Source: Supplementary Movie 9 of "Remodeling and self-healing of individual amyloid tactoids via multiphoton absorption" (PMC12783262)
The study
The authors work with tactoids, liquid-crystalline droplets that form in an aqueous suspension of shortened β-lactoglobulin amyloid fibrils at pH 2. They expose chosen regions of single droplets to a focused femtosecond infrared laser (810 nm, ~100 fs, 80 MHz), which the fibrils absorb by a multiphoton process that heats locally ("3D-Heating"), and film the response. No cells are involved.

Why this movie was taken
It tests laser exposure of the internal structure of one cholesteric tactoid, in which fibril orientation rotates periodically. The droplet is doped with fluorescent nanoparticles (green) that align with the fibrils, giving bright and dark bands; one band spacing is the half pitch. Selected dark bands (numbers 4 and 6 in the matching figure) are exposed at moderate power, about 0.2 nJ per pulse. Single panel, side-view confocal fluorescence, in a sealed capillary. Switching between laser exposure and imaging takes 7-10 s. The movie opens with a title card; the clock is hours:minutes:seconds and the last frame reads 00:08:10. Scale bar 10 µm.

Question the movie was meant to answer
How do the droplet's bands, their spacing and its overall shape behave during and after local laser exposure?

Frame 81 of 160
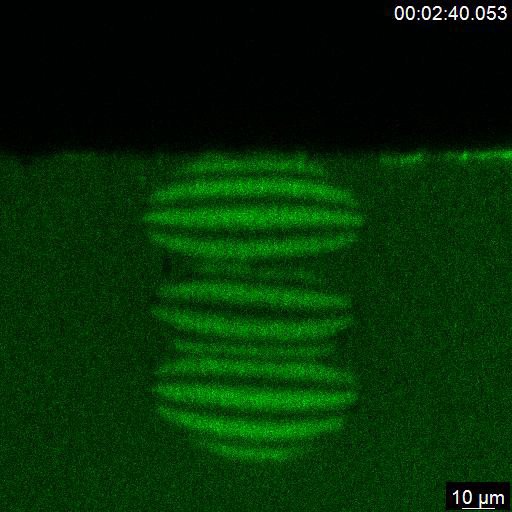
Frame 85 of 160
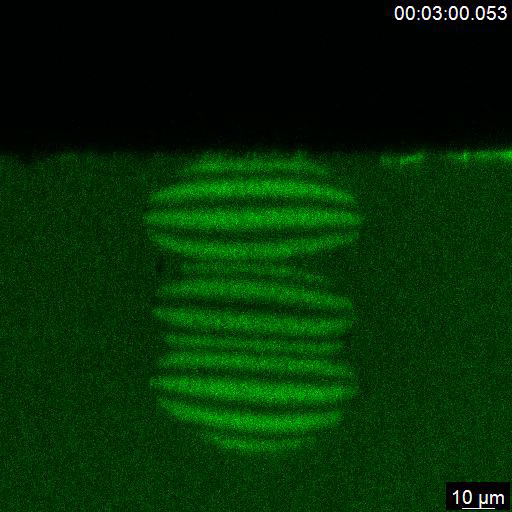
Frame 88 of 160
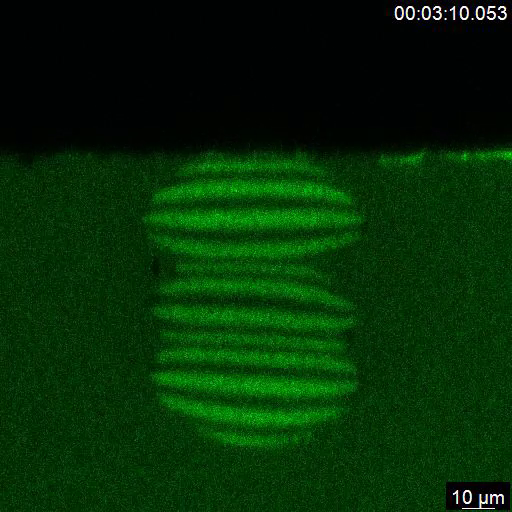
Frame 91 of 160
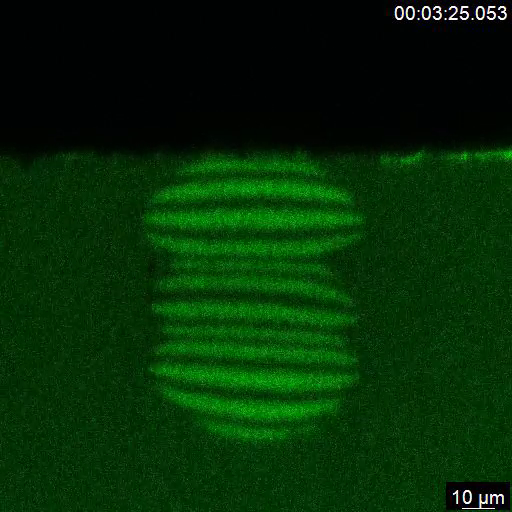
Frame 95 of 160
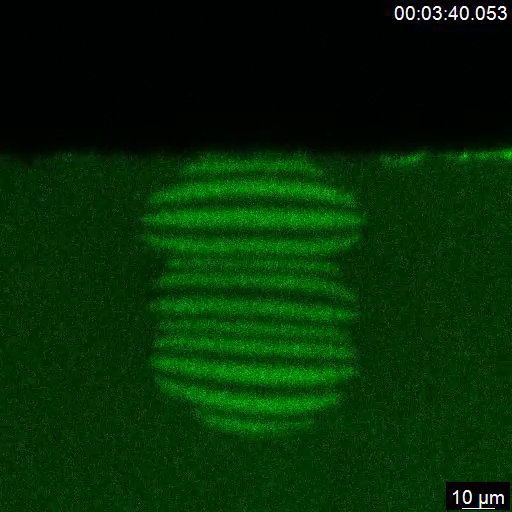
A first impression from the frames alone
Exposed zones broaden without matching thinning, while unexposed layers supply most of the shortening. After about 3:10 the bands flanking each waist hardly approach each other (upper about 11 to 10.5 µm, lower about 12 µm with a small later loss). The waists meanwhile fill sideways, the upper inner band going from about 41 to 67 µm. The unexposed repeat between the waists falls from about 10.7 to 6.3 µm, and most outer repeats from 9-10 to about 7 µm. If cross-sections are round, the exposed zones gain volume and the unexposed ones lose it. Uniform squashing of fixed layers would not do this. Fibrils and solvent may permeate between layers, or fibrils may rotate in place so that the bands shift past the material. Both are slow modes known for cholesterics, but the movie cannot tell them apart.

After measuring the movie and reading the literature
Untouched layers do nearly all the shortening
In one laser-stretched banded amyloid droplet, all 7 layer spacings the laser was not aimed at shrank during recovery and supplied essentially all the late shortening, while the 2 exposed zones, each now holding one extra band, kept their thickness; whether material moved between layers is untested.

What could not be tested comes first. The movie has no tracers and never shows the third axis, so it cannot say whether fibrils moved between layers. And one part of the reading came out against it: only 1 of 2 exposed zones gains volume.

The droplet is caught recoiling. Before the clip two dark bands were exposed, the droplet lengthened from 65.7 to about 98 µm, and a bright band formed in each exposed zone (paper). At the start of the clip full unexposed spacings are stretched to 9-10.8 µm, and each exposed zone already holds two short ones.

I tracked all 12 bands in this one droplet. All 7 unexposed spacings shrink. From 3:10 the band stack shortens by about 14 µm. The exposed zones contribute almost nothing (10.9 to 11.3 and 12.2 to 11.75 µm), although the upper one did thin before 3:10, from 13.1 µm. The unexposed middle spacing falls from 9.6 to 6.1 µm. The upper waist fills sideways (inner band about 39 to 51-61 µm); the lower fills only slightly.

Treating layers as round, apparent volume falls in 7 of 7 unexposed repeats: about 26% in the middle, 22-26% tip-side, 8-15% wall-side. The exposed zones go +1 to +16% (upper) and -8 to -12% (lower). The whole droplet loses 10-17%, so most of the apparent loss does not reappear in the exposed zones. Dimming and noise do not cause it (<1%).

The simplest account is pitch relaxation: stretched layers recoil, already short ones do not. The paper reports reversible pitch change in Fig. 5e,f and broadening then shrinking of half pitch. Its Fig. 5c kymograph and Supplementary Fig. 24b already contain the spacings. It does not report that unexposed layers widen less than their thinning requires.

That leftover may be an unseen change of shape. The side view is an xz section; about 35% growth along y would conserve the middle layer. The nearest other paper, PMC7591495, met the same non-round caveat. Shrinkage of the droplet may add. Rotation in place or permeation would also fit; permeation is expected to be very slow.

Movie 7, cut along the bands with no lasting extra band, is a mixed contrast: its cut spacing thins (10.4 to 7.8 µm), unlike Movie 9, but its intact repeats change by -13 to +19% in apparent volume, so some lose too.

Seen: the split of shortening by layer. Untested: cause and mechanism. What is left as new is a per-layer breakdown of pitch relaxation in one droplet.

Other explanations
These can act together, so the numbers do not sum to one.
1. Non-round cross-section accounts for most apparent loss (0.45). For: side view is an xz section (Fig. 4b), y is unseen, exposure is ROI plus z-stack, and PMC7591495 attributes a slight calculated volume loss of cholesteric tactoids to non-axisymmetry. Against: the middle layer would need about +35% in y. Untested: no 3D stack.
2. Droplet-wide shrinkage, fibrils or water leaving to the dilute phase (0.5 as contributor). For: total -10 to -17%; paper notes slight volume reduction in another recovery. Against: uneven, -26% middle, about 0 in the exposed zones together.
3. Material permeating from unexposed to exposed zones (0.15). For: shares of the total shift. Against: exposed volume gains in only 1 of 2 zones; PMC7493995 calls permeation viscosity extremely large. Untested: no tracer.
4. In-place rotation, bands moving relative to fibrils (0.25). For: unequal pitches give a drive. Untested: no tracer.
5. Bleaching or noise in edge finding: rejected as main cause (<1%). But threshold choice shifts per-region changes by up to about 15 points (upper exposed zone).

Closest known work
Nearest, source PMC12783262 (opened in passages): same droplet, gives spacing, length and reversible pitch change; left as new is only the split of shortening by layer and the apparent per-layer volume. Nearest other, PMC7591495 (opened in passages): flow-stretched amyloid cholesteric tactoids keep band number and nearly constant total volume, pitch following the short axis; differs in stretching across the helix, whole droplet, no inserted band. PMC9120485 (opened in passages): exponential shape relaxation of amyloid tactoids, slower twist; no layer volumes. PMC7493995 (opened in passages): amyloid cholesteric re-forms one half-pitch layer at a time in a rigid capillary, permeation flow negligible; no deformable droplet. PMC13610352 (search abstract only): thermally driven changes in cholesteric droplets.

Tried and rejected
First width measure (fixed contrast threshold) broke up faint new bands and was replaced. The a check measure gave a 23 to 30 thousand µm3 gain in the upper exposed zone, favouring the reader; it undercounted the faint, uneven new band early (31 against 39 µm) and is not relied on. Fluorescence per repeat over background: middle 1.66 to 1.80, exposed repeats 1.66-1.89 to 1.82-1.95, wall-side nearly flat or slightly down; no clear dilution or concentration difference between zones, though bleaching and particle partition limit it. Comparing absolute volume with Fig. 5b 'Original' was dropped because its scale bars do not fit the stated lengths. Movie 7 frame-100 sum discarded (false band outside the droplet). My first draft called Movie 7 layers nearly conserved (-2 to -12%); rechecking a check gives -13 to +19%, so that contrast is weakened.

